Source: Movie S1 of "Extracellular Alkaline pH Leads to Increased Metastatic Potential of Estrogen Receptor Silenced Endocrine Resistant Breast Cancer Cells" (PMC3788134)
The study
The authors use human breast cancer lines made insensitive to endocrine therapy by shRNA depletion of the estrogen receptor (ER) in MCF-7 cells. These lines show features of an epithelial to mesenchymal transition. The authors test how they, and ER-positive and other lines, respond to a change in the pH of the culture medium.

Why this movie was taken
It follows living IM-26 cells, one of the ER-silenced lines, during a pH change. The cells grow as a monolayer in a small petri dish in bicarbonate-buffered medium. Taken out of 5% CO2 into normal atmosphere, the medium drifts from pH 7.4 to about 8.3; small dishes allow a rapid change. No drug is added. Single greyscale transmitted-light view (phase-contrast appearance), with no fluorescent marker; brightness reflects optical contrast, not a labelled molecule. Time lapse over 39 min, 20x magnification; the frame interval for this movie is not stated, and no clock or scale bar is visible in the frames supplied.

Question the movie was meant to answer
Does the appearance or arrangement of these cells change while the medium becomes alkaline, and if so how and when?

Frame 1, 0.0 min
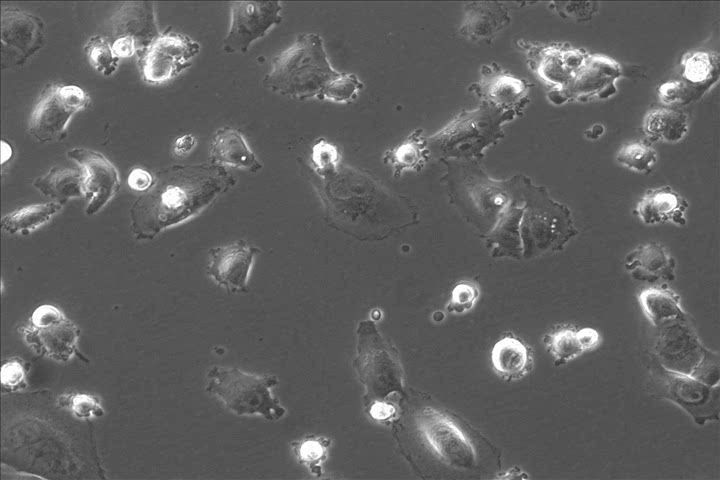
These breast cancer cells have lost the estrogen receptor and taken on mesenchymal features, so each largely manages its own shape, adhesion and movement instead of sitting in a tight epithelial sheet. Normally, integrin adhesions hold such a cell to the dish, actin polymerization pushes thin lamellae outward, and myosin contracts the cortex beneath the membrane. Where the membrane detaches from that cortex, or the cortex breaks, internal pressure can inflate a bleb. As CO2 leaves the medium, alkalinization could shift this balance through ion exchangers, cytosolic pH and pH-sensitive actin regulators; the experiment asks whether it visibly does.

At the start the population is mixed and sparse, with single cells and small clusters separated by bare dish. Some cells are well spread, thin enough to show the nucleus, with finely scalloped margins; a few neighbours meet along a distinct border. Others are rounded and thick, hence strongly refractile, perhaps weakly attached, dividing or dying. Many of the compact cells already carry knobbly, phase-dark protrusions around their edges, probably blebs, though ruffles or retraction remnants are possible in a still image. Either the line blebs at baseline or the pH drift had begun before filming; one frame cannot tell which.

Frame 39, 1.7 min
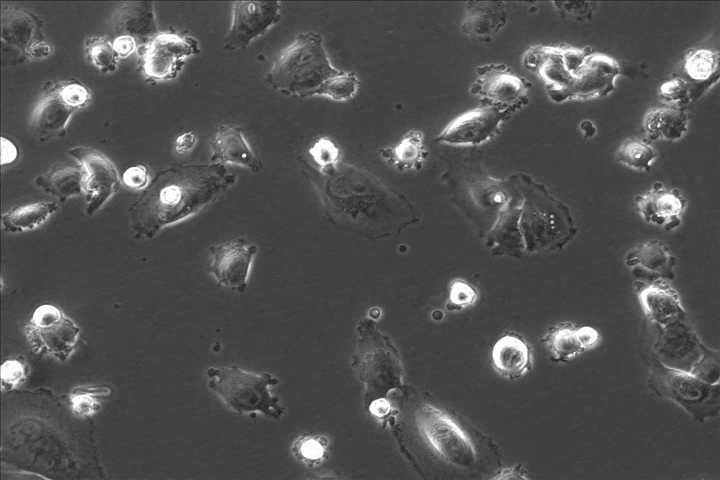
The compact cells are remodelling their surfaces within tens of seconds: around several of them the dark knobs change size and position while the cell bodies stay put. That favours the earlier reading of blebs over fixed retraction remnants. In other cells, pressure inflates a bleb quickly, then actin and myosin reassemble beneath its membrane and pull it back over a minute or so; these knobs turn over at a compatible pace.

One elongated cell goes further. Flat until about 1.1 min, it then draws in its margin and thickens into a narrow, highly refractile spindle by 1.7 min, opening a gap from the rounded neighbour at its tip. So rapid a collapse suggests cortical contraction pulling against weakening adhesions, rather than slow loss of protrusion, though neither is visible directly.

The broad, thin cells, including those sharing a border, barely change. The response is therefore cell by cell, and a single retraction cannot yet be assigned to pH.

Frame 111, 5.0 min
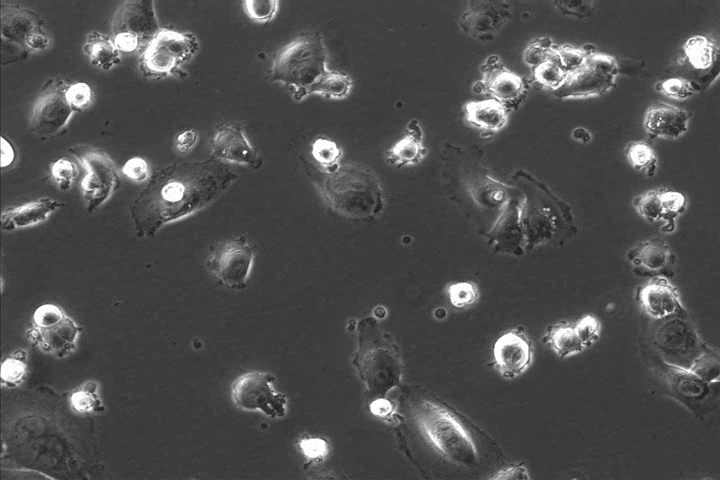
Contraction is now spreading to more cells, each on its own schedule. The spindle-shaped cell collapses into a sphere between 2.8 and 3.4 min, then becomes knobbly; a cell at the upper field edge and a smaller one on the opposite flank round up at about the same time. Even a broad, thin cell succumbs: its outer lamella holds until about 3.9 min, then draws in toward the nucleus. That weakens the idea that well-spread cells are spared, although the bordered pair stays largely spread.

Several cells rounding within two minutes makes coincident mitosis unlikely. Probably myosin tension is outpacing adhesions that are letting go, with alkalinization a plausible trigger but no constant-pH control here; early death remains possible.

Blebbing is also becoming lopsided in some cells. One contracts into a smooth dome with its blebs crowded at one end, and others extend a single dark process. Perhaps cortical flow leaves one weak pole, but none is clearly migrating yet.

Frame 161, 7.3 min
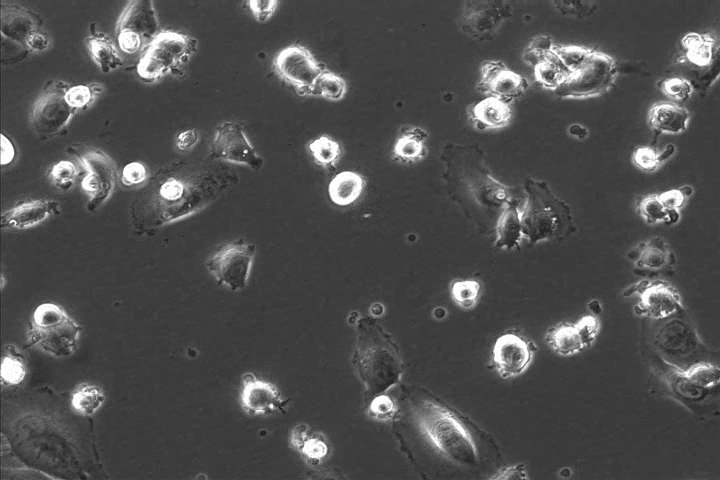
Rounding continues as a sequence of separate, abrupt collapses. A broad cell in mid-field first shows curved folds, then from about 5.8 to 6.9 min its remaining sheet shrinks to a smooth, refractile sphere, leaving bare dish beside its rounded neighbour. Probably adhesions fail in series, each loss shifting more cortical tension onto those left. The sphere has no obvious blebs yet; the earlier spindle-shaped cell also rounded before turning knobbly, so contraction may raise pressure first and blebbing follow.

Contraction does not always break contacts: a cell near the upper edge domes up while still joined to its small partner. In the bordered group, however, the narrow cell pulls in and its shared border partly opens.

The lopsided blebbing proves unstable. The domed cell now blebs from more than one side, and dark processes on cells at the far flank reappear pointing elsewhere. That weakens the idea of a fixed weak pole. Several broad cells still hold, so thresholds differ; pH remains the plausible trigger, unproven here.

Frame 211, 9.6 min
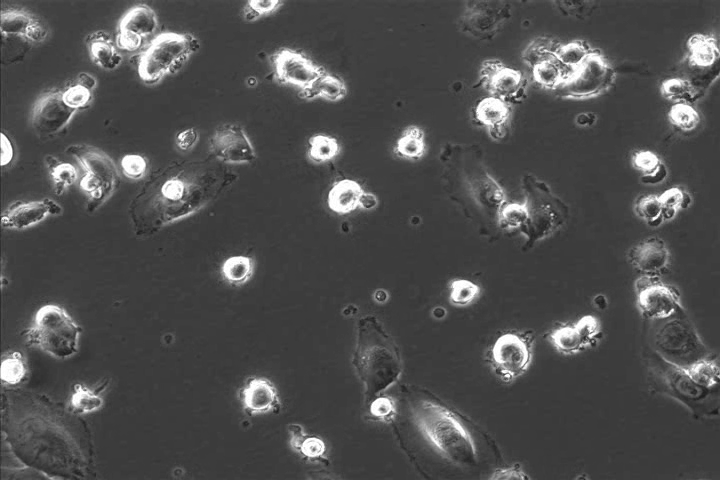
The prediction that contraction comes first and blebbing follows now gains support: the mid-field cell that became a smooth sphere by 6.9 min stays nearly smooth until about 8.4 min. A small bleb appears by 8.6 min, a rod about as long as the body is wide by 9.0, and by 9.2 this has become a shorter bulb on a neck, drawn back to a lobe against the body at 9.6. Rounding probably raises cortical tension and internal pressure until a weak patch of cortex gives way; rod-to-bulb conversion suggests fluid-filled membrane rather than a stiff actin bundle.

More cells collapse meanwhile. An isolated, partly spread cell becomes a sphere between 7.7 and 8.8 min, without any neighbour pulling on it. The narrow cell of the bordered group also rounds up, with a short, curved process at its base at about 8.6–9.0 min that is gone by 9.2, so it looks more like a bleb than a tether. Its two broad partners hold, so contact neither protects nor condemns a cell.

On the far flank, one rounded cell's dark process swings progressively round its rim, pointing first toward one neighbour and ending curled on the opposite side, while the body barely moves. This resembles the circling blebs of other rounded cells, where cortical repair on one side and detachment on the other shift the weak spot: vigorous protrusion without traction.

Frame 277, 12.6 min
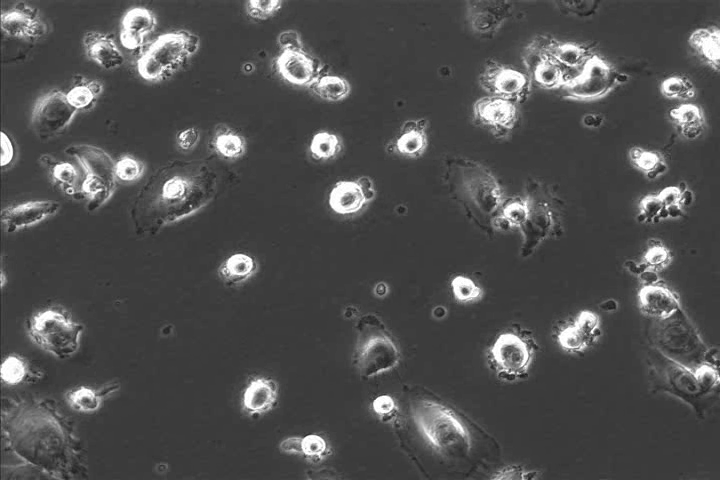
Contraction now reaches cells that had held out, and blebbing need not wait for it. On the far flank, a thin disc-like cell already has short knobs round its rim by about 9.3 min and a distinct dark lobe at 10.0, while still flat; it becomes compact and refractile by 10.6 and has a new lobe at its rim by 11.1. The mid-field cell, by contrast, stayed smooth for over a minute after rounding. The order therefore varies, probably with how soon the stressed cortex yields relative to the adhesions.

Some broad cells fail more gradually. One touching a small sphere withdraws its near end from about 11 min, breaking that contact and doming up while its far tip remains extended; adhesions probably release unevenly. The large corner cell thickens centrally as its margin becomes ragged, and one broad mid-field cell also draws back its outer edge. A few others still hold.

The circling bleb gives way by 10.6 min to two opposed protrusions, with the body in place. Several cortical sites can therefore yield together, which argues against stable polarity or migration.

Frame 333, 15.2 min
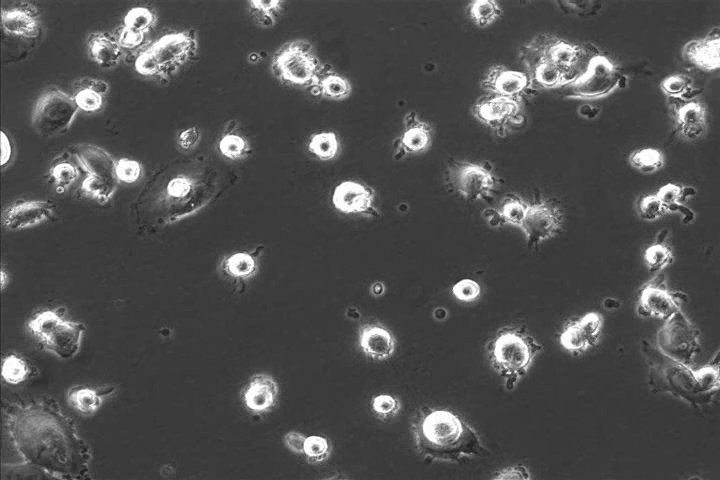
Contraction now takes most of the remaining hold-outs, and their resistance looks like a threshold rather than immunity. The large broad cell near the lower edge stays spread until about 13.9 min, then withdraws its lamella and becomes a thick, refractile dome by 15.2, still ringed by a ragged skirt and parted from its small neighbour. The cell that had begun doming with one tip extended finishes rounding, and a flat cell at the upper edge also becomes compact.

The two broad mid-field cells shrink more gradually. One bristles with radial strands from about 13.9 min, probably retraction fibres: membrane tethered at surviving adhesions as the body pulls inward. This supports uneven adhesion release over wholesale detachment. In another pair, joined along a border near the far flank, one partner draws in while the other remains spread.

Blebs also differ in fate. One far-flank cell enlarges a bleb by 13.5–13.9 min and largely reabsorbs it by 15.2, suggesting that its cortex can still repair itself. A neighbouring pair keeps a long, bending process without travelling. Such recovery argues against terminal collapse in that cell, though pH remains an untested cause.

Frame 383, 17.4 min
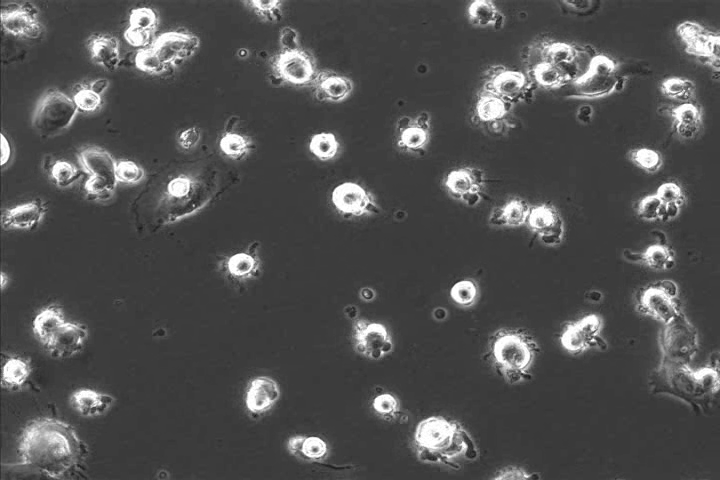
Contraction overtakes the two gradually shrinking mid-field cells, and here too blebbing accompanies it rather than waiting for it to finish. Dark knobs gather along both cells' margins by 15.5–15.9 min, while the bodies are only partly drawn in; refractility keeps rising until the cells are compact at about 16.8–17.4 min. As in the disc-like cell earlier, cortex probably yields locally once tension is high enough, even while some adhesions hold. A few radial strands persist, consistent with retraction fibres.

The large corner cell also draws in and domes from about 16.7 min, while the large lower cell's ragged skirt gives way to bulky dark lobes.

Bleb turnover remains fast. One rounded far-flank cell shoots out a long process by 15.5 min and has largely withdrawn it by 16.3, and the neighbouring pair's long process shortens into lobes. Recovery this quick suggests working contractile cortex, arguing against general death. A few cells stay spread, including the broad mid-left cell beneath a small round one.

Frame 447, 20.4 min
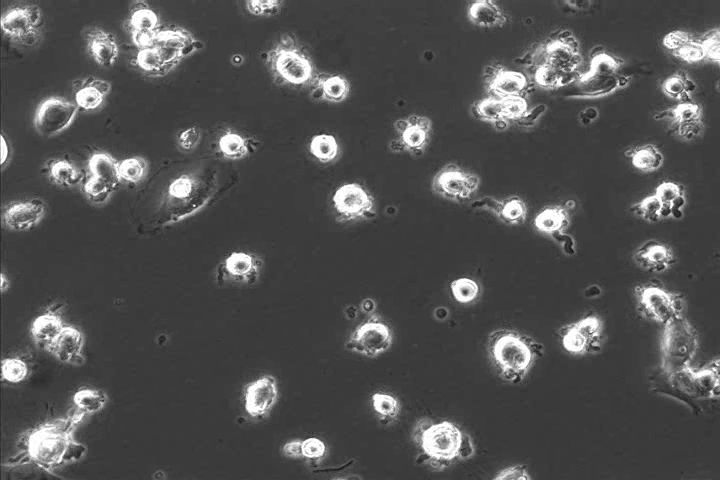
Contraction claims more hold-outs. Beside a small round cell near the left flank, a broad cell draws in gradually: its rim turns steadily more refractile from about 18 min and it is a domed teardrop by 20.4. The folded cell below it also becomes compact. The large corner cell shrinks to a thick body with ragged lobes and strands. A thin mid-left cell and the cells near the right edge remain spread.

In rounded cells, protrusion is becoming longer rather than simply more frequent. Two touching cells separate by 18.9 min; one then keeps a wavy process for at least 1.5 min, and the other extends one away from its partner from 19.4. Pressure probably drives cytoplasm through narrow cortical weak points, with slow cortical repair letting the process persist, although actin-driven extension is possible. Recovery elsewhere survives: a nearby cell shoots out a rod by 17.9 min, which bends and is largely withdrawn by 20.4, while a cell on the far flank reels in two processes by 18.4.

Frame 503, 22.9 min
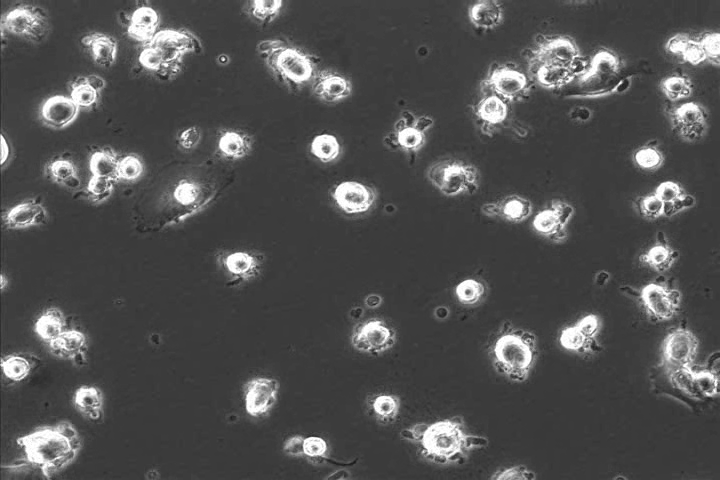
Contraction is now finishing off partly collapsed cells, and the rounded cells mostly cycle through protrusions. Near the left flank, the cell that had begun doming keeps a teardrop outline until about 21.6 min, then becomes a sphere by 22.9 while still touching its small neighbour, so loss of spreading again need not break contact. Processes that had bridged the corner cell and its small partner at 20.4 min have pulled apart by 20.7; this was a brief meeting of protrusions, not a lasting attachment. Near the right edge a thin cell draws in, more gradually, while the lamella below it persists. The thin mid-left cell still holds.

The wavy process that had seemed persistent shortens abruptly between 20.7 and 21.0 min, and that cell then carries several short ones. Its former partner's outward process lasts until about 21.6, curls into lobes by 22.1 and is a shorter loop at 22.9. On the far flank, a cell extends one rod by 21.2 min and another by 22.5, and is nearly smooth at 22.9. Such rapid withdrawal suggests the cortex reassembles even around long processes, weakening my suggestion of slow repair. Actin could still help extend them; the bodies hardly travel.

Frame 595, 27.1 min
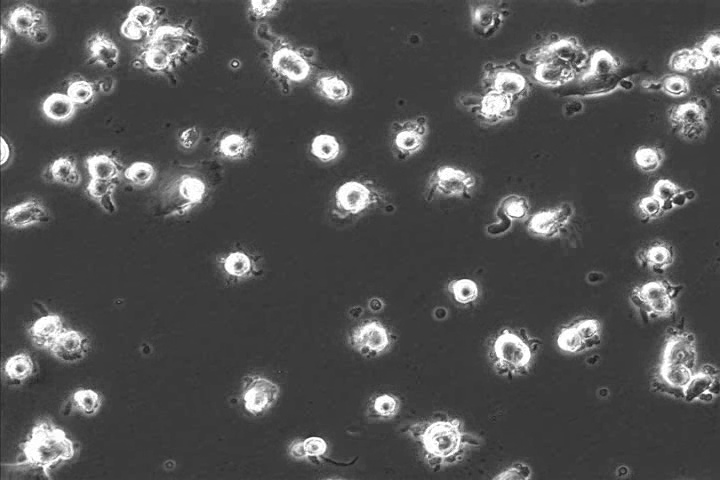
Contraction reaches two of the last spread areas, both gradually. The thin mid-left cell draws its lamella in stepwise from about 23.6 min; by 27.1 it is reduced to a faint veil and a short ragged edge under the small round cell that has sat over it since the start, so the bright sphere there is probably not its own rounded body. The lamella near the right edge thins to strands by about 25–26 min and is gone by 27.1, leaving compact, blebbing cells. Slow shrinkage again fits adhesions releasing piecemeal under sustained tension. In the upper-right cluster, one cell not only keeps its broad lamella and sharp lower margin: from about 25 min the sheet also becomes more distinct along a faint fan of processes beside it, away from the cluster. Resistance therefore varies, and some spreading may still be possible.

Rounded cells remain vigorous. One carries two rods at 24.3 min, reduces them to short lobes by 25.7, then within 0.7 min before 27.1 sends out a thick process curling round its side. Such speed and bulk favour pressure-driven flow through a cortical gap, though actin may contribute.

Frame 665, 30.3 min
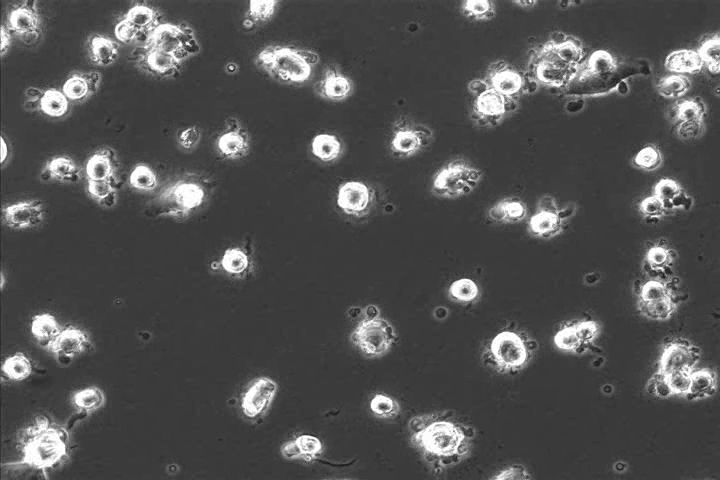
The population is now mostly contracted, and its activity is less new rounding than turnover of protrusions. The clearest case is the small mid-right cell with the curled process: by 27.7 min the hook swells into a bulb on a narrow neck, by 28.2 it is a rounded lobe against the body, and by 30.3 it has shrunk and faded. That shape change suggests cytoplasm flowing under pressure through a cortical gap, followed by partial retraction, and favours blebbing over an actin-built rod.

Its neighbour, already rounded, loses a fan of thin strands between about 27.1 and 27.8 min. The fan had been there for well under a minute, so it was probably a brief set of processes rather than old adhesions letting go. The oval upper cell also withdraws its long process by 30.3.

Resistance persists in the upper-right cluster, where one cell keeps its sharp margin while its lamella reaches a distinct, dark, blunt tip by about 29.0 min. It is gaining a defined sheet while its neighbours round, so alkalinizing medium, if that is the trigger, does not abolish spreading everywhere. The mid-left veil narrows without vanishing. With turnover this vigorous, most cells still appear mechanically active.

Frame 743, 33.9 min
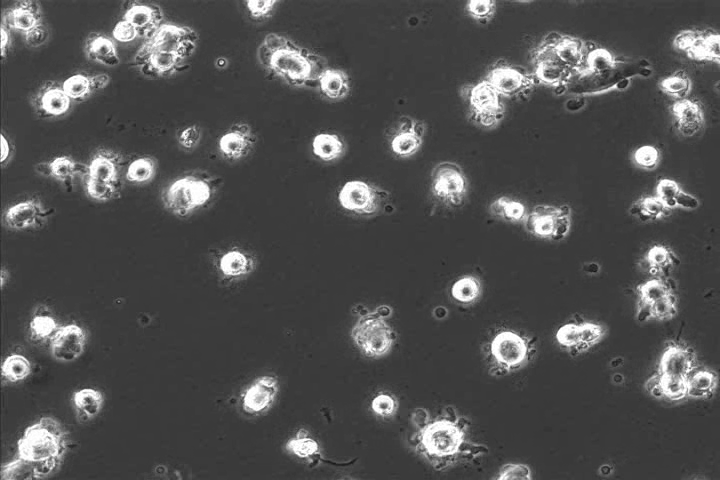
Contraction has nearly run out of spread cells to act on, so what remains is rapid cycling of protrusions on bodies that stay put. In the mid-right pair, the small left-hand cell sends out a long process between 30.9 and 31.5 min. By 32.1 it is gone, and a rounded lobe sits beside the body. Its partner carries a bulb-ended process at 31.5 that also becomes short lobes. Bulbs and rapid collapse again suggest pressurized cytoplasm followed by cortical retraction, though actin cannot be excluded. The oval upper cell extends a process again by 31.5 min, so withdrawal had not ended its activity.

One mid-field cell broadens and loses refractility at 32.7–33.3 min, then is compact and bright again by 33.9, perhaps a large bleb or a shift in its body rather than respreading. In the lower mid-field, a cell that had rounded at about 14.5 min is likewise broad and only weakly refractile under a thick collar of blebs.

The mid-left veil is now gone: what was left of the thin cell forms a thick body pressed against the small round cell over it. In the upper-right cluster, the last broad lamella persists, its tip now ending in two dark knobs.

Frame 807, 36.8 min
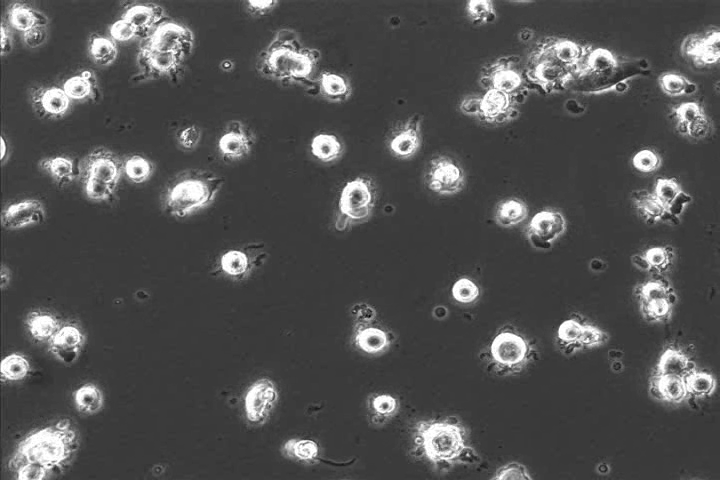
Contraction now re-compacts a cell that had already rounded, while other rounded cells keep blebbing without travelling. In the lower mid-field, the cell with the broad collar of blebs first rounded at about 14.5 min; from about 34.4 it draws the collar in and by 35.8–36.8 is a smooth, bright sphere again. Loss of refractility was therefore reversible in this cell, and probably its cortex regained enough tension to squeeze the blebs back. Small objects beside it were there long before, so they need not be blebs it has shed.

In the mid-right pair, the right-hand cell shoots out a long process at 34.8 min, reduces it to a lobe by 35.8, then bulges from its underside by 36.3. The site that gives way therefore moves as each protrusion is recovered, and the left-hand cell becomes a smoother sphere, separating from it.

Not every weak spot moves. The small cell above mid-field keeps protruding from the same side while the process bends and changes from bulb to point, perhaps because its cortex is locally slow to repair; the body still stays put.

The upper-right lamella persists.

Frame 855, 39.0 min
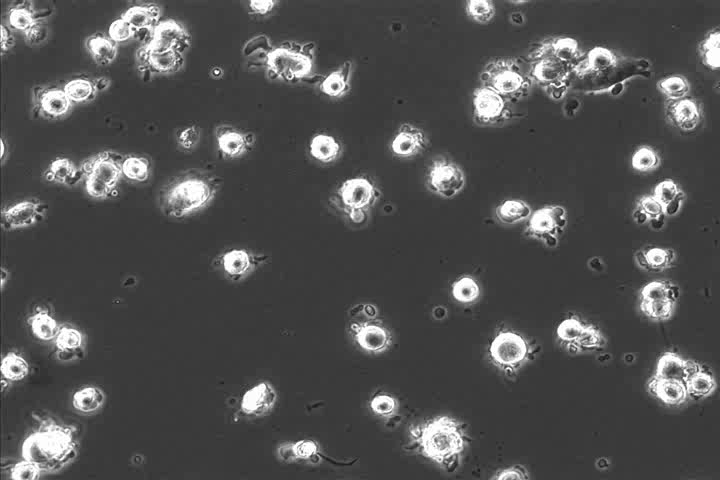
Contraction has largely run its course, but the cortex keeps failing and recovering. In the mid-right pair, the right-hand cell drives out a bulb-ended process by 37.2 min, swings it downward by 37.5 and breaks it into short lobes by 38.3. The left-hand sphere's smoothness was only a pause: it bulges by 37.5 and lobes toward its partner by 37.9. A cell near the upper edge keeps a long process from about 37.9 to 38.4; at 39.0 a thick process there is curled over toward its flank, still extended. The mid-right cell's recovery within about a minute again fits pressure-driven blebs with cortical repair, although actin could help the longer ones.

The small cell above mid-field retracts its process and protrudes on the same side again, supporting a locally weak cortex.

The upper-right lamella persists to the end. So most spread cells rounded and blebbed, asynchronously and without obvious migration, as the medium was expected to alkalinize. Ongoing repair argues against widespread death; causation and reversibility remain untested here.

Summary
Cell shape here reflects a balance: adhesions and lamellae keep the cell spread, while cortical contraction pulls it into a ball. During filming that balance tips toward contraction, cell by cell. At 0.0 min thin spread cells coexist with rounded ones, some already blebbing. A spindle-shaped cell draws in by 1.7 min and is a sphere by 3.4. Many others have rounded by 9.6 min, most by 17.4 and nearly all by 30.3; the strongly refractile area roughly doubles and levels off after about 24 min. Some collapse within a minute or two. Others shrink over several minutes, leaving ragged skirts and strands, probably because adhesions release piecemeal.

Rounded cells then cycle through blebs and longer processes, many withdrawn within about a minute. Rods that turn into bulbs on necks suggest that internal pressure drives cytoplasm through weak cortex, which actin and myosin then repair, though neither is visible here and actin could extend some processes. Bodies stay nearly in place. One upper-right cell keeps its lamella to 39.0 min, and the sheet becomes more distinct outward at about 25–29 min.

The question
Yes, appearance changes strongly: spread cells become compact, refractile and actively blebbing. The change begins within the first few minutes, proceeds asynchronously and is nearly complete by about 30 min, as the frames at 0.0, 9.6, 17.4 and 30.3 min show. Arrangement changes less. Contracting cells open gaps and some contacts break, but others survive, and cells neither migrate obviously nor gather.

The movie answers whether and how clearly, but when only relative to filming. It only partly answers whether pH is responsible: pH is not measured, no constant-pH control is shown, and some cells blebbed at 0.0 min. In the companion movie of this line dividing, most cells are spread and most rounded ones smooth, so widespread collapse is not simply its usual state; its pH is not shown. Reversibility is not tested either. The companion movie labelled as recovery at pH 7.4, as supplied, matches this one image for image in reverse order, from about 39 back to 11 min, so it is not independent evidence of recovery. Particles that settle into focus favour the forward direction here.

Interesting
1. Cells under the same medium collapse up to about 30 min apart, and one lamella survives, with or without neighbours. Thresholds may differ in adhesion strength or cytosolic pH regulation; elevated cytosolic pH is reported to weaken talin's hold on actin and favour adhesion disassembly [PMC12309418]. The asynchrony is certain, the cause a guess. Image a ratiometric pH dye with labelled paxillin, and inhibit the exchanger NHE1.

2. Contraction and blebbing are variably coupled: the mid-field cell stays nearly smooth from 6.9 to about 8.4 min before blebbing, whereas a disc-like cell has a lobe while still flat (10.0 min) and two broad cells bleb when only partly contracted (15.5–15.9 min). Local cortical strength may set the delay. Moderately sure of the timing. Image F-actin and myosin II, and inhibit myosin or ROCK.

3. Weak spots wander in some cells (a process circles its cell by 9.6 min) but recur in others (the small cell above mid-field, to 39.0 min), without travel. Cortical memory and poor traction may explain this; moderately sure of the pattern. Track ezrin and actin, and test whether confinement turns blebbing into migration.

